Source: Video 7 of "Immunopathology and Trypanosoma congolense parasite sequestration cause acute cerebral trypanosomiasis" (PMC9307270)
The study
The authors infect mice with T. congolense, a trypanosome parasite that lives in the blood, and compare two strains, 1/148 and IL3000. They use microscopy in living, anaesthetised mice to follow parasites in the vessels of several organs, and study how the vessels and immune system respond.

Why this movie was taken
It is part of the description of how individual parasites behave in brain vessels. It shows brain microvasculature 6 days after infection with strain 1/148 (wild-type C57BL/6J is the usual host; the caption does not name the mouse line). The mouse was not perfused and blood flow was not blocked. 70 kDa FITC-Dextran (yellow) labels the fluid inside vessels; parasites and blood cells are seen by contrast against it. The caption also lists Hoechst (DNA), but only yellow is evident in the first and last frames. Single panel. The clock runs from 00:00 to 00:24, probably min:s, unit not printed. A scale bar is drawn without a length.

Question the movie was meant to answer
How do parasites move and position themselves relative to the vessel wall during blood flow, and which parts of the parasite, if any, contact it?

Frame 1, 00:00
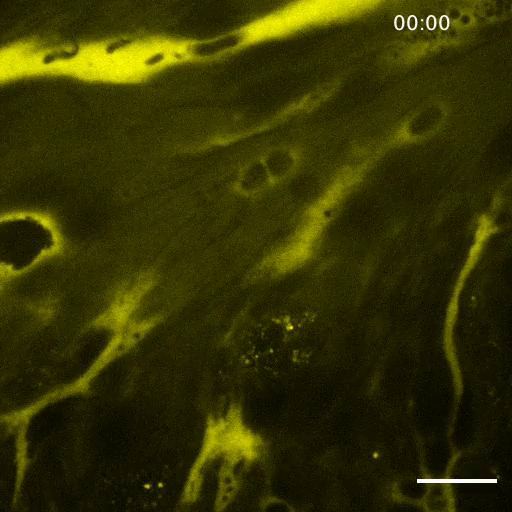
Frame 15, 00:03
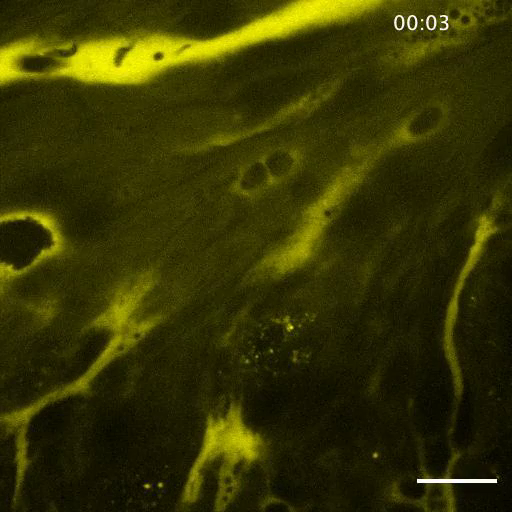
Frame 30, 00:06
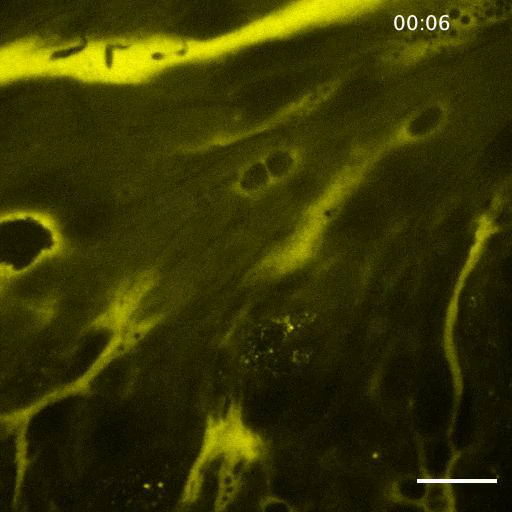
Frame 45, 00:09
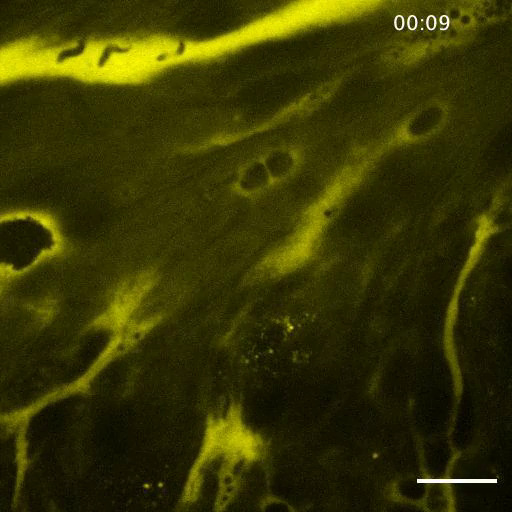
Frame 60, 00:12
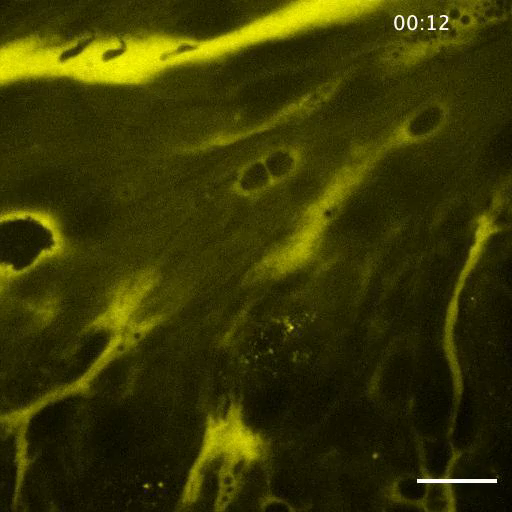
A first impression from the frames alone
The vessel carries almost no visible red cells for 24 seconds. Seen: apart from three parasites and one large passing cell, the lumen is nearly uniformly filled with dextran. Established: normal blood has abundant red cells, which exclude dextran, and at the slow speed of the passing cell they should appear as separate dark shapes. No queue of red cells follows the large cell out of the neck. Inference: plasma skimming at an upstream branch or blocked side vessel, infection-associated anaemia, imaging within a cell-free layer near the wall, or a near-stalled segment. More speculatively, the vessel could be a lymphatic draining leaked dextran. A plasma-rich, slow segment would be a favourable place for parasites to hold on.

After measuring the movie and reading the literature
A parasite-holding brain vessel nearly empty of red cells
In one small vessel of one infected mouse, a 24-second movie shows bright plasma, three wriggling parasites and one large passing cell but no clear train of red blood cells; why is untested.

The tests that would settle the cause are missing: there are no labelled red cells, no flow measurement, no other depth of this vessel and no blood or lymphatic marker. What follows concerns one vessel in one movie.

Blood vessels of this size normally carry many red cells, which exclude dextran and appear black. Here the lumen is evenly bright apart from three writhing parasites and one large cell that squeezes through the neck. The file has 25 real exposures about a second apart. The large cell is in 4 of them; in the other 21 no new cell-sized body appears. In the arm core, smoothed brightness stays within 1.9% of its median in 25 of 25 exposures, and artificial shadows of 5% contrast were found in at least 95 of 100 trials. That test covers the arm core only. Elsewhere in the arm some edge pixels dip further: 13% of the arm mask goes below 0.9 at some time, possibly through slow focus or wall drift. Falling noise at high brightness suggests display compression, so faint shadows may be understated.

Red cells moving too fast to resolve are less likely than absence but not excluded. Fast flow in Video 5 looks like a dark, streaked core, whereas this arm is brightest in its centre. The large cell moved 53-62 pixels per exposure, about 13-16 micrometres per second at an inferred scale. Its edges are blurred, exposure time is unknown, and its area fits either a leukocyte or a red cell, so I do not name it.

Red-cell-poor lumen was not repeated in 0 of 3 informative unblocked-flow movies, meaning none of Videos 3, 5 and 6 shows it. Video 1, with blocked flow, is partly similar by eye, and Video 2 is too faint. Anaemia alone is a poor fit, since it lowers counts without emptying vessels.

My reading, at about 55%, is a plasma-rich segment that is slow or stalled. Slow flow rests on one cell; skimming and plugging are both unseen. A weak texture shift in the lower bulb might be slow flow, parasite motion or drift. If the column stalled, all exposures sample the same small volume. A lymphatic or leak channel remains open in this hazy field.

The paper uses the movie for flagellar attachment, and I found no remark on missing red cells in the passages and figures opened. Brain capillary stalling is known. What is left as new is one parasite-bearing, apparently plasma-only vessel; whether this helps parasites hold on is untested.

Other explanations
Fast or blurred red cells: 12%. For: exposure time unknown, about 1 s between exposures, passing cell's edges blurred. Against: Video 5 shows fast flow as a dark streaked core; this arm is centre-bright and steady to 0.7%.
Cell-free layer or focal plane: 10%. For: no Z-stack of this vessel. Against: the arm is only about 9 um wide at the inferred scale, and the large cell and parasites are visible in the same plane.
Lymphatic or leaked-dextran channel: 13%. For: irregular calibre, hazy fibrous surroundings, no marker. Against: brightest sampled structure; the authors call it a brain vessel.
Display compression hiding faint shadows: 5%. For: noise falls at high grey levels. Against: no pile-up at 255; parasites and the large cell are strongly dark.
Systemic anaemia alone: 5%. For: T. congolense lowers red-cell counts in mice. Against: C57BL/6 mice began dying below 60% of normal, so even severe anaemia is not absence; Videos 3, 5, 6 show many cells.

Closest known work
Nearest opened: PMC8962364 (keyword passages), capillary stalling in mouse brain from leukocyte-endothelium interaction. Same: local interruption of normal red-cell passage in brain microvessels. Differs: pericyte loss, no parasite, capillaries, and red-cell-free plasma is not its subject. Left as new: only that one vessel with attached T. congolense looks plasma-only for 24 s.
PMC2664899 (opened): anaemia in T. congolense mice; blood counts, no vessels.
PMC4400075 (opened): T. brucei in mouse dura with 70 kDa dextran; leak and extravascular parasites, not red-cell-free lumens in the passages read.
Abstract openings only: PMC4735796 (simulated red-cell partition at bifurcations), PMC11865532 (T. congolense in engineered microvessels), PMC3118350 (murine cerebral malaria occlusion).
PMC6501506: could not be opened. A final search for plasma-only capillaries gave nothing closer.

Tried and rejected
Flow from displaced texture correlation: arm, no displaced peak above 0.05 (static 0.11); lower bulb, 0.27 at -2 px and 0.27 at -4 px, too ambiguous to claim a speed. Nucleus test of the passing cell: blue channel 1-4 grey levels, unusable. Arm texture is static between halves (0.96, partly shading), so no tracers. Calling the passing cell a leukocyte: withdrawn, because area and blur allow a red cell or clump. Using its edge sharpness against fast red cells: withdrawn. Dark dots of about 8-10 px in neighbouring dim structures: not used as red-cell controls, too small at the inferred scale.

